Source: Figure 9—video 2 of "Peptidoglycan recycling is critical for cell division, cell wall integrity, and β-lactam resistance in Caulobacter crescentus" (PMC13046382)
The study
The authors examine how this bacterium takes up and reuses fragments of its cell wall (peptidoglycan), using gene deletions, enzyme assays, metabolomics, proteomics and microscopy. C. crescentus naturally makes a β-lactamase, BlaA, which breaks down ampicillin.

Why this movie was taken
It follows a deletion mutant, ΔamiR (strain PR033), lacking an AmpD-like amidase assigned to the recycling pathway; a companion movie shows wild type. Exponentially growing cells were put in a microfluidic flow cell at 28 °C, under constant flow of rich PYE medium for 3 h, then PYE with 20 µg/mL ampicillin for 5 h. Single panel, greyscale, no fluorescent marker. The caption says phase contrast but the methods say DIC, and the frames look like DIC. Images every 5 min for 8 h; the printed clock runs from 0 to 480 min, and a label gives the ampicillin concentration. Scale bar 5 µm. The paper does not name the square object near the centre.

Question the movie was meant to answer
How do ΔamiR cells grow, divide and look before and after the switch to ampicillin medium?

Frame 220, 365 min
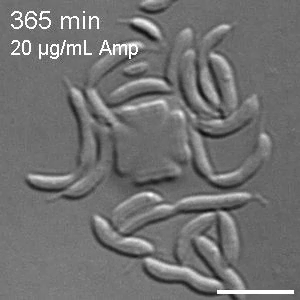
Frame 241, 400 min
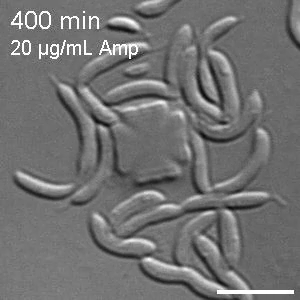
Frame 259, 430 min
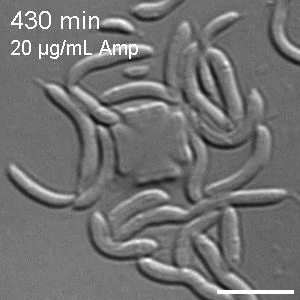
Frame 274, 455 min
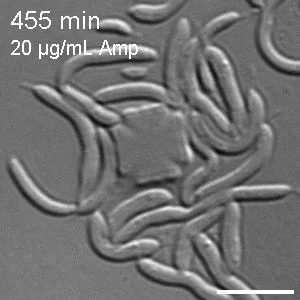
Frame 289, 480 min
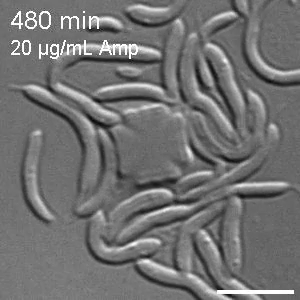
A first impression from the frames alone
Halves of an unresolved pair seem to start their own division, and the half that does so is not consistently the stalked or the longer one. In the arched pair, the longer stalked half shows a possible new waist from about 400 min. In the folded cell, the stalk belongs to the outer half, which is longer (over 5 µm), yet the shorter, stalk-free inner half (about 4 µm) folds at its own middle at about 440-450 min. If both waists are real, neither length nor the old stalked pole decides which half divides next, and the halves run separate division programmes before they move apart. The arched-pair waist is the weaker case: from about 395 min the V apex and a neighbouring cell overlap it and make the contrast look twisted.

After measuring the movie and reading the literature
One suspected new division site is contact, one uncertain
In ampicillin-treated bacteria, one of two suspected second division sites is a contact effect and the other is a sharp fold that probably, but not certainly, marks a late split in one squeezed cell, so the movie cannot tell which sister divides first.

What is missing comes first. The claim needs two real second waists in two still-joined pairs, and proof that the halves are closed compartments. DIC images cannot test continuity or septum formation, and my contrast test for a gap was weak. Of the two named pairs, one suspected waist fails and one is probable. Of seven paired bodies I count at 330 min, two of them partly out of frame, one shows a probable second site by 480 min.

The arched pair. The stalked half is an even rod until 375 min. Its edge contrast then falls at one spot, as the folded cell's apex comes down above it and above another cell's top. A mark on the cell should have travelled from 218 to 235 px as it grew; the dip went only to 223, beside a neighbour edge fixed at 218. I judge it a contact effect, later a bend. The estimate assumes even growth.

The folded cell. The mother's waist is plain from about 250 min; the same measure finds no dip in the stalk-free inner half up to 425 min. That half then buckles, and between 425 and 480 min its lower piece turns 79 degrees one way while the upper stub turns 26 degrees the other. Other strongly bent cells curve smoothly. A hinge at one point is thus seen; a septum there is the simplest reading, at about 65%. Evidence against it: at the supposed gap, contrast nears background in only one frame (f271), it was already low at f262 when the cell still looked continuous, and a texture measure never reached background. DIC is nearly blind to rod sides in that direction, so a growing waist could not have been followed. Compression as a cause is untested.

Was the pair unresolved? Two ends are visible at the apex by 420-440 min, before the inner half folds apart. This is by eye, but it weakens the idea of separate programmes in joined halves.

What remains is one pair in which the shorter, stalk-free half may split while the stalked sister shows no waist. Published single-cell work shows wide variation in sister timing, and chains of unseparated bodies are known in other Caulobacter mutants. One crowded, drug-treated case cannot show that pole and length do not matter.

The paper does not describe the event, and its Figure 9C panels fall on either side of it. Its phrase 'unable to divide' is too strong for at least one pair, on the left, which parts at about 460 min. A membrane dye with an FtsZ marker would settle the fold.

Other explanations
(a) Buckling with no septum, about 30%: for, path length exceeds end-to-end distance by about 20% at f265-271 (coordinates), no earlier waist, weak gap contrast; against, other strongly bent cells in the field form smooth curves and the pieces turn opposite ways about one point. (b) Overlap of two different cells, about 5%: the half is traceable as one rod f199-262. (c) Separate programmes in still-linked halves, under 15%: for, the outer half shows no waist by 480 min; against, the apex ends look distinct by about 420-440 min, and the second example fails. (d) Real waist in the arched stalked half, about 10%. (e) Pole and length do not decide order: 1 usable pair, cannot be tested.

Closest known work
Nearest: PMC5607218 (passages opened): ΔftsE chains joined by thin connections; it also cites chains with closed compartments in ΔdipM and E. coli hydrolase mutants. Same: unseparated bodies in a chain; differs: mutant, no antibiotic, no order of division in what I read. PMC11474046 (passages opened): swarmer progeny grow about 13% slower than stalked siblings and G1 varies from 4.5 to 90 min; same: sister timing; differs: no ampicillin. PMC10336132 (passages opened): chaining on AmiC depletion, filamentation in ΔdipM. PMC13046382 (source, opened): same movie, event not described. Left as new: one possible late split of a stalk-free half under ampicillin, n = 1.

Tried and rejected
Shear-direction reconstruction did not give clean bodies at any angle. The dark-edge width proxy reads the mother's waist but fails on the inner half from f259, in the low-contrast direction. Gap contrast as proof of separation is withdrawn: the re-run gave one near-background frame only and the texture measure went against it. The arched tracker's minimum jumps to about x 214 after f265 and its tip limit saturates at 284, so those values were not used; the automatic apex position also jumps after f232. Searches on compression and on linked-daughter timing under β-lactam found no close match among results, which does not prove absence.

